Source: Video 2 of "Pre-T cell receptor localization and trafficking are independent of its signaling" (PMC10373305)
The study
The authors express the complete pre-T cell receptor (preTCR) or the αβTCR in non-immune cells, to study receptor trafficking without T cell signalling.

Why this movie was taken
It is a RUSH assay in live, transiently transfected HEK293T cells expressing the preTCR. The extracellular end of TCRβ carries a streptavidin-binding peptide and GFP, so a streptavidin-KDEL hook holds the receptor in the ER until biotin is added. Four panels, left to right: TCRβ-GFP (receptor; green in overlay), mCherry-CaaX (plasma membrane marker; blue), AF647-labelled anti-GFP nanobody (red), overlay. The nanobody is in the medium and cannot enter a cell unless bound to receptor exposed at the surface; nanobody binding itself dims GFP. Spinning-disk confocal, one frame every 2 min. The printed clock runs from -10 to 90 min; nanobody is added after the first frame, biotin at 0 min. Scale bar 10 µm. The panel labels do not name the receptor; the file number and caption say preTCR.

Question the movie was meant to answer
After biotin is added, does the distribution of receptor or nanobody signal change, and if so when and where in the cells?

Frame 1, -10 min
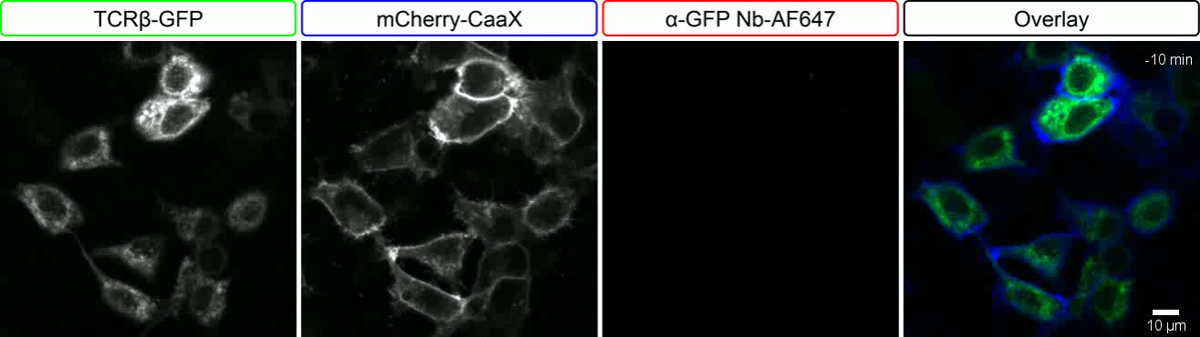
These HEK293T cells are holding the preTCR in the endoplasmic reticulum, before biotin gives it a way out. In developing T cells, the preTCR pairs TCRβ with the invariant pre-Tα chain and the CD3 and ζ subunits. Assembly normally occurs in the ER, and complete complexes travel through the Golgi to the plasma membrane, from which they can be internalised and recycled or degraded. HEK cells lack the T cell signalling machinery, so trafficking can be followed largely on its own. Here the streptavidin-KDEL hook grips TCRβ on its lumenal side. Biotin will compete for streptavidin and release a synchronised wave of receptor, and extracellular nanobody will then report whether any reaches the surface and whether it is taken back in.

TCRβ-GFP now fills a mesh through the cytoplasm and rims the dark nuclei, as expected for ER continuous with the nuclear envelope, and it lies mostly inside the mCherry-CaaX outline. Brighter clumps in some cells are probably dense ER, though some receptor beyond the ER cannot be excluded. Expression varies widely between cells, as is usual after transient transfection. The empty nanobody channel is only a baseline: the probe has not been added, so it cannot yet rule out receptor leaking to the surface.

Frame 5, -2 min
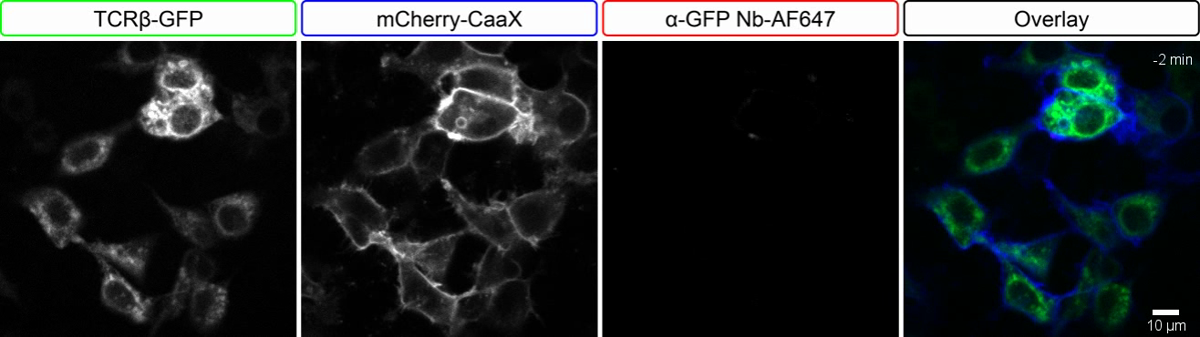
The hook is largely holding: with nanobody now in the medium and biotin still to come, the HEK cells expose very little preTCR. TCRβ-GFP keeps its reticular, nucleus-rimming ER pattern, and the nanobody channel stays nearly empty through several minutes of exposure. This is a better control than the first frame, though a partial one, because the display cuts off the weakest signal: at -8 min, when less is cut off, faint outlines ring most cells and not only the brightest. The clearer exceptions are two spots, one at the edge of each cell of the bright pair, and a barely detectable outline around the brightest cell. These could be slight leakage where receptor outnumbers hook, or nanobody sticking nonspecifically; none grows steadily.

The cells are far from idle, though. Their mCherry-CaaX membranes ruffle and extend and withdraw processes within minutes. By -2 min the brightest cell contains a membrane-marked ring about 4 µm across in a gap in the receptor-filled ER, probably a macropinosome, although an infolding of the surface is possible. It carries no obvious nanobody signal, so fluid uptake alone is not visibly loading cells with probe here.

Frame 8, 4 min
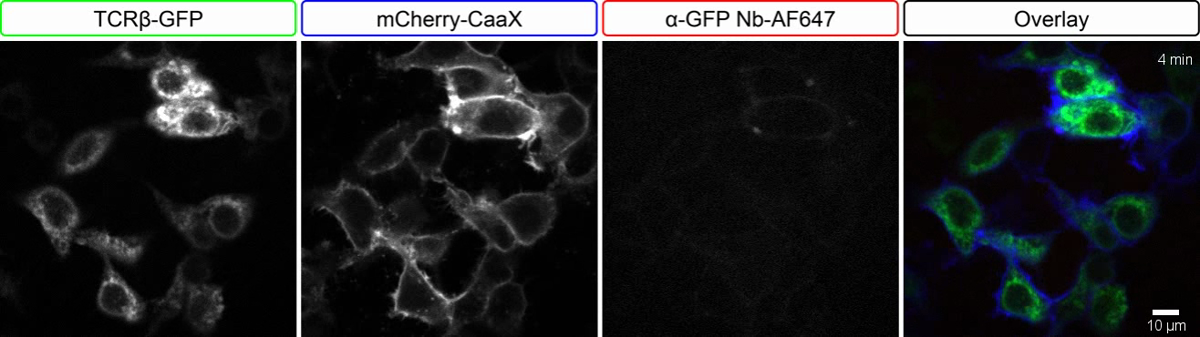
Biotin has been present for about four minutes, but the preTCR has not visibly left the ER. TCRβ-GFP still forms a mesh around the nuclei, with no consistent gathering beside the nucleus that would suggest arrival at the Golgi. Biotin must first enter the cells and displace receptor from streptavidin, and freed receptor must then load into COPII carriers at ER exit sites. In other RUSH assays, biotin uptake is itself a slow and variable step, and some HEK293T cells do not respond at once (PMC12708715), so a lag is expected.

The nanobody background rises across the whole field at 0 min, before released receptor could have travelled to the surface, and faint outlines become visible around most cells. They follow mCherry-CaaX about as closely in cells with little TCRβ-GFP as in the brightest one. This fits a general membrane background, such as nonspecific sticking or crosstalk from the membrane marker, better than leaked or newly delivered receptor.

Surface ruffling continues. The membrane-marked ring fades and is gone by 4 min, having shrunk, fused or left the focal plane, still without obvious nanobody.

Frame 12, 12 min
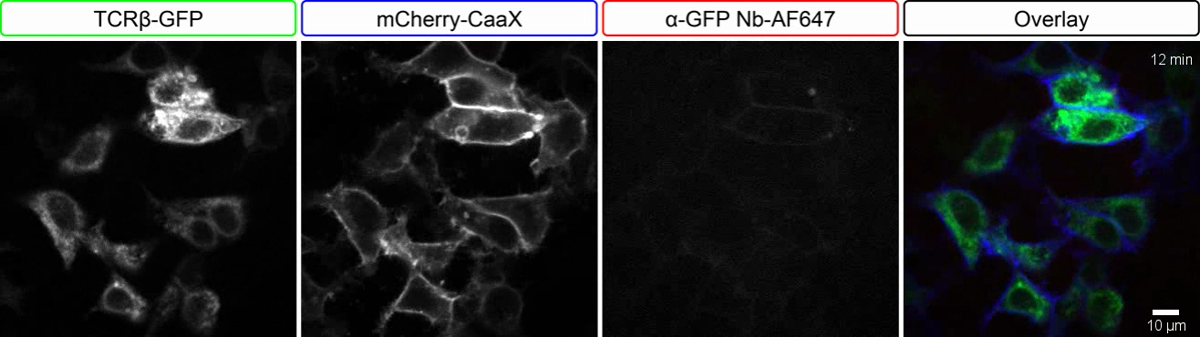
By 12 min some preTCR may be starting to leave the ER, but most is still there. TCRβ-GFP continues to fill the cytoplasm around the nuclei. In the brightest cell, receptor looks more concentrated in a patch beside the nucleus, the lower, later tailed cell shows a small bright spot at its nuclear edge, and in a few cells the nuclear rim is less distinct. This would fit early cargo gathering at ER exit sites or reaching the Golgi. However, dense clumps lay in the brightest cell's patch before biotin, and these cells are shifting shape and focus, so arrival at the Golgi is not established without a Golgi marker.

No newly released receptor is detectable at the surface: faint nanobody outlines surround most cells in proportion to their mCherry-CaaX, with no excess on the bright pair, where most receptor would be expected.

From about 8 min, gaps open in the brightest cell's ER, and by 10 min one holds an mCherry-CaaX ring, probably another macropinosome. It too lacks obvious nanobody, so membrane uptake is continuing without visible receptor-bound probe.

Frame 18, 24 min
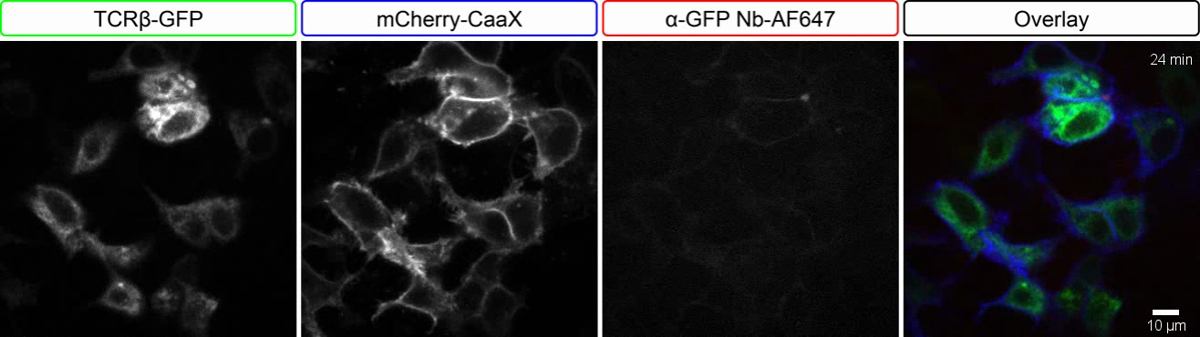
Most of the preTCR is still in the ER 24 min after biotin, although a small fraction may be moving forward. TCRβ-GFP keeps its mesh and nuclear rim in most cells, but the lower cell's compact spot beside its nucleus has persisted since about 10 to 12 min and could be cargo in ER-to-Golgi intermediates or the Golgi, or dense ER moving into focus. The rounded receptor bodies by the upper cell of the bright pair are not part of a wave: they were there before biotin. The patch noted at 12 min has not clearly grown as the ER empties, which weakens its reading as a Golgi wave.

Slow entry of biotin could explain the delay, since in other RUSH assays cells given biotin respond at widely different times (PMC12708715). Quality control retaining TCRβ not yet assembled with its partners could also be limiting export.

The nanobody shows no sustained rise, only the general faint outlines and a persistent spot at the edge of the upper bright cell, so no surface arrival is evident. The brightest cell withdraws its pointed end after 18 min and rounds up. Its membrane ring is faint at 24 min but still there, so this compartment has lasted some 14 min without obvious nanobody.

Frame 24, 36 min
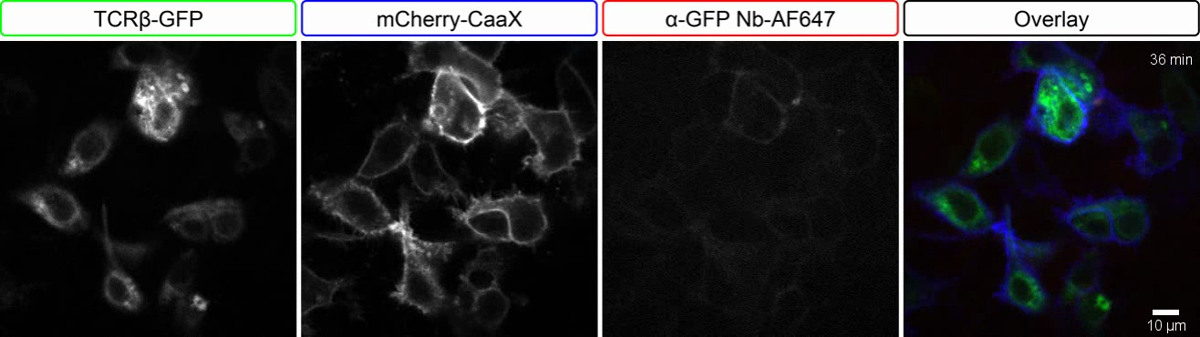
The preTCR now appears to be gathering in a post-ER compartment, probably the Golgi, in several HEK cells. In the isolated spindle-shaped cell, TCRβ-GFP collects at one pole of its nucleus from about 28 min, and by 32 to 36 min it forms a compact cluster of spots that stays in place. The triangular cell below it concentrates receptor along one side of its nucleus from about 30 min, and a dim lower cell builds a bright cluster that peaks at 34 to 36 min. The brightest cell also shows brighter clumps beside its nucleus. This strengthens the Golgi reading I had discounted at 24 min, although there is no Golgi marker and cells are still changing shape and focus.

Export is slow and partial, since the nuclear rim and cytoplasmic ER signal remain. The rounded bodies by the upper bright cell barely change, so they are probably not cargo in transit.

By 34 to 36 min the nanobody outline of the brightest cell begins to strengthen beyond its earlier level, while other cells hardly change. This is slight, but it is probably the first receptor reaching the surface, in the cell that makes the most. The same cell's membrane ring, now about 5 µm wide, still carries no obvious nanobody.

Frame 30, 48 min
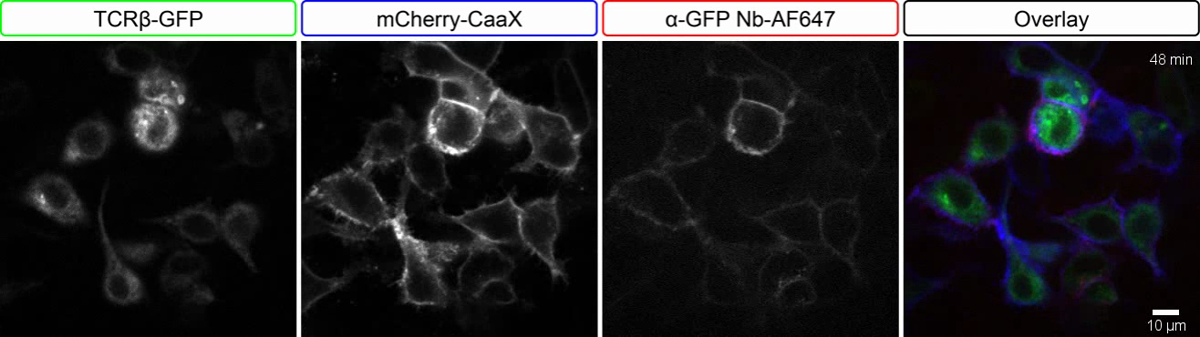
The preTCR is now clearly reaching the cell surface. Nanobody on the brightest cell's plasma membrane, which had only begun to strengthen at about 36 min, rises steeply to 48 min, and from about 42 to 44 min outlines emerge around several other cells, including the lower pair. Because nanobody sees only exposed receptor, this probably marks Golgi-to-surface carriers fusing with the plasma membrane. The strongest outline is on the cell with most TCRβ-GFP, not simply where mCherry-CaaX is brightest, which argues against membrane-marker bleed-through. That cell also rounds up, which may sharpen its edge but cannot explain the rise on others.

The perinuclear pools behave differently from cell to cell. The triangular cell's concentration beside the nucleus peaks at about 40 min and starts to weaken as its nanobody outline appears, and the dim lower cell's cluster fades after 38 min, both consistent with cargo leaving the Golgi, though shifts in focus could contribute. The spindle cell keeps its cluster even as its outline brightens, so entry there may still match exit. Much receptor remains in the ER, so export is partial. Nanobody stays mainly at the edge; a few speckles in a dim lower cell are too ambiguous to call endocytosis.

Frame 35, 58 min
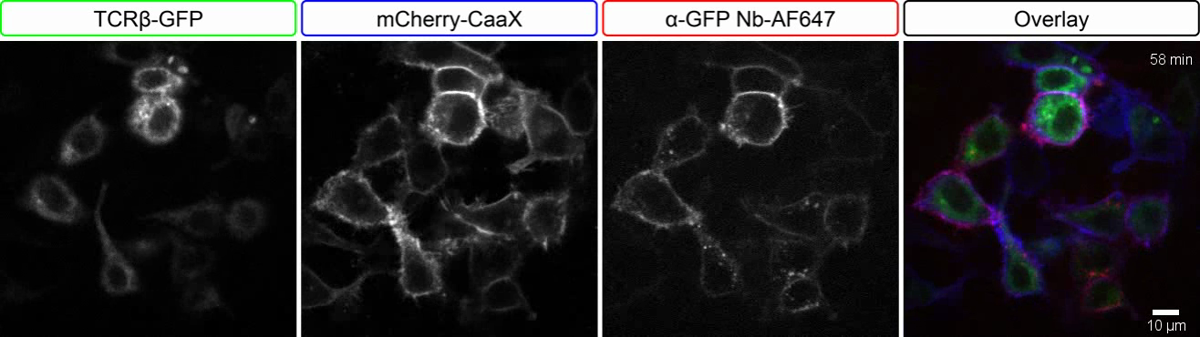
The HEK cells are still delivering preTCR to the plasma membrane, and some appear to have begun taking it back in. Nanobody outlines strengthen around the bright pair and several dimmer cells. From about 52 min, discrete nanobody spots also appear inside the mCherry-CaaX outlines of the tailed cell, the lower pair and the spindle cell beside the brightest one, and they persist or multiply to 58 min. Receptor-bound nanobody is probably entering endosomes, within about 10 min of the first surface rise in these cells. The dim cell's speckles, too ambiguous at 48 min, now fit this reading. Earlier membrane rings lacked nanobody and these spots follow surface labelling, which argues against simple fluid uptake, although surface folds or nanobody clusters remain possible.

The brightest cell stays mainly edge-labelled, with only a few specks inside, so its delivery may still outpace uptake. The triangular cell's perinuclear concentration has dispersed by 58 min, while the spindle cell keeps its own. TCRβ-GFP dims in several cells but keeps its ER pattern; nanobody cannot quench receptor inside the ER, so bleaching, focus or export must contribute there.

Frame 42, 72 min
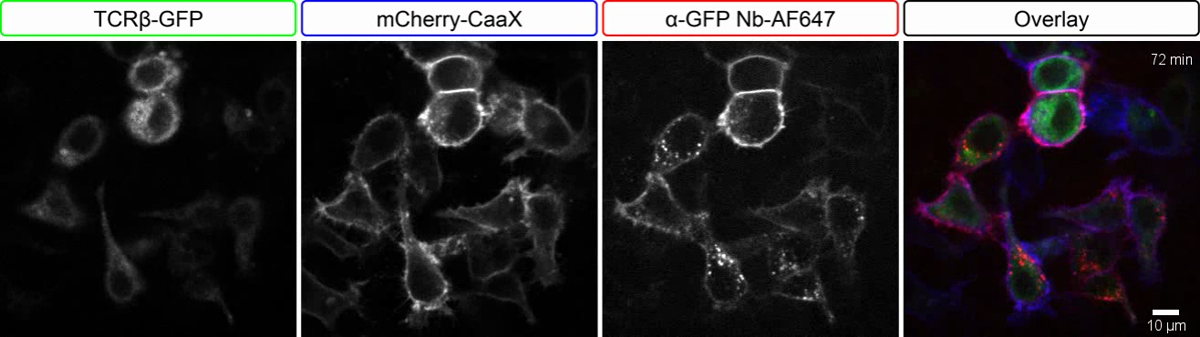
The HEK cells are now internalising preTCR steadily, while new receptor still reaches their surface. From 60 min, nanobody spots grow brighter and more numerous in the tailed cell, the cell beside the brightest one and the dim lower cells. By 72 min the tailed cell holds a dense group between its nucleus and tail, well inside mCherry-CaaX, which strengthens the endosome reading over surface folds. Uptake without ligand or T cell machinery suggests constitutive endocytosis; whether the receptor is recycled or degraded cannot be told here.

The bright pair's nanobody outlines strengthen, including at their shared contact, and few spots appear inside them, so delivery probably outpaces uptake there. The brightest cell becomes lobed around 66 min, then smooths, while its surface label persists.

Most spots lack obvious TCRβ-GFP, as expected if nanobody, and perhaps endosomal acidity, dims GFP. The remaining ER pattern shows that export is still incomplete.

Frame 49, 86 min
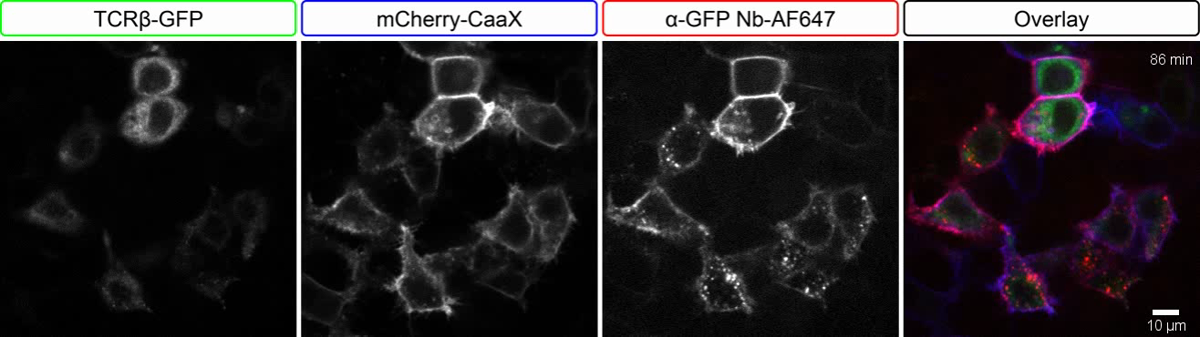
The HEK cells keep internalising preTCR, and the brightest cell, until now mostly edge-labelled, appears to be joining them. From about 74 to 76 min, nanobody specks and haze increase in its cytoplasm on one side of the nucleus, and by 84 to 86 min they are dense there, where mCherry-CaaX also shows small rings. These are probably endosomes filling with receptor, although this cell is flattening and some signal could be folded surface coming into focus. Its outline and shared contact stay strong without clearly rising, so delivery and uptake may be nearing balance.

The tailed cell withdraws its tail from about 78 min, and its nanobody spots spread around the nucleus, as endosomes would when the cell reshapes. The lower cells gain larger spots, consistent with continued uptake or endosome fusion.

Fine TCRβ-GFP puncta emerge in the tailed cell and the lower pair as their ER signal dims. Some lie near nanobody spots, so part of the internalised receptor may keep detectable GFP; others could be secretory carriers. The bright pair still retains much receptor in the ER, and the spindle cell still holds its perinuclear cluster.

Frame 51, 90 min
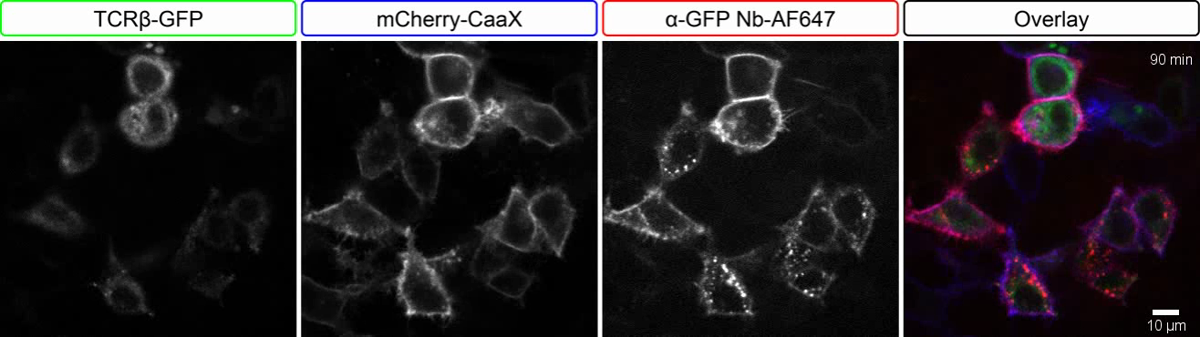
At the end of the recording the HEK cells hold preTCR in at least three places at once: the ER, the plasma membrane and, probably, endosomes. The spindle cell also keeps its cluster beside the nucleus, probably receptor still in the Golgi, though endosomes may now mix with it. Little changes in these last four minutes, so none of these pools is emptying visibly.

The brightest cell pulls in its spikes next to the neighbouring cell and becomes rounder, yet its nanobody speckles persist beside the nucleus, partly within gaps in the TCRβ-GFP-filled ER. This favours endosomes over surface folded into focus by flattening, though mCherry-CaaX there means folds remain possible. In the tailed cell, nanobody bodies line up along one side of the nucleus, and the lower cells keep many spots that shift between frames, as mobile endosomes would.

Overall, biotin was followed by a slow, partial wave: perinuclear gathering from about 28 min, surface arrival from about 36 min in the brightest cell and 42 min in others, and probable uptake from about 52 min. Persistent ER signal in the bright pair probably reflects unassembled or still-hooked TCRβ, or continuing synthesis. Recycling and degradation remain unresolved.

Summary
HEK293T cells held preTCR in the ER on a streptavidin-KDEL hook, then exported part of it after biotin. From -10 to about 24 min, most TCRβ-GFP stayed in an ER-like mesh around the nuclei, while nanobody showed only faint outlines that followed mCherry-CaaX in most cells, plus a few spots. From about 28 min, receptor gathered beside the nucleus in several cells, probably in the Golgi. From about 36 min in the brightest cell and 42 min in others, nanobody increasingly marked the plasma membrane, showing that receptor had become exposed there. Meanwhile the perinuclear pool dispersed in the triangular and dim lower cells but persisted in the spindle cell to the end. From about 52 min, nanobody spots appeared inside cells, then multiplied and brightened through 72 to 90 min, most likely as receptor entered endosomes. No T cell machinery or added receptor ligand was needed, so this uptake is probably constitutive. By 90 min, receptor lay in the ER, at the surface and probably in endosomes. TCRβ-GFP dimmed overall, through some mix of export, nanobody binding, bleaching and focus. The movie cannot separate recycling from degradation.

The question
Yes, both distributions change, and the movie answers clearly for nanobody and partly for receptor. Nanobody stays near background before biotin and to about 32 min, begins to rise at the brightest cell's edge at 34 to 36 min and at other cells' edges from about 42 min, and forms intracellular spots from about 52 min. At 72 and 90 min, smaller or dimmer cells carry many spots, while the bright pair is strongly edge-labelled, with speckles building in one cell from about 74 min. TCRβ-GFP gathers beside nuclei at 28 to 40 min, but calling this the Golgi needs a marker. In the companion αβTCR movie, receptor also gathers beside nuclei from about 30 min but leaves the ER more completely, so the slow start is shared while the partial export may not be; two movies cannot settle this. Without a no-biotin control or endosome marker, biotin dependence and the identity of the spots remain inferred.

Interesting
1. Cells with less TCRβ-GFP fill with nanobody spots early, while the brightest pair keeps mainly surface label. Endocytosis may saturate at high expression, or incompletely assembled receptor may be internalised differently. The difference is visible, but the cause is uncertain and few cells are shown. Internalised fraction could be plotted against expression, with pre-Tα and CD3 levels measured.

2. Rounded TCRβ-GFP bodies by the upper bright cell are present before biotin and at least one remains at 90 min, so they do not take part in the wave. From about 54 min they lie outside that cell's mCherry-CaaX outline, so they probably belong to the thin neighbour overlapping it. They could be ER whorls or accumulated unassembled receptor that biotin does not free, with low confidence. Z-stacks with ER and ERAD markers, or electron microscopy, would distinguish these.

3. Early mCherry-CaaX rings, 4 to 5 µm wide and probably macropinosomes, lack obvious nanobody; one lasts from about 10 to 36 min, although spots appear only later. This suggests uptake depends on surface receptor rather than fluid, with moderate confidence. Co-fed dextran, a non-binding nanobody, and clathrin or dynamin inhibition would test the route.

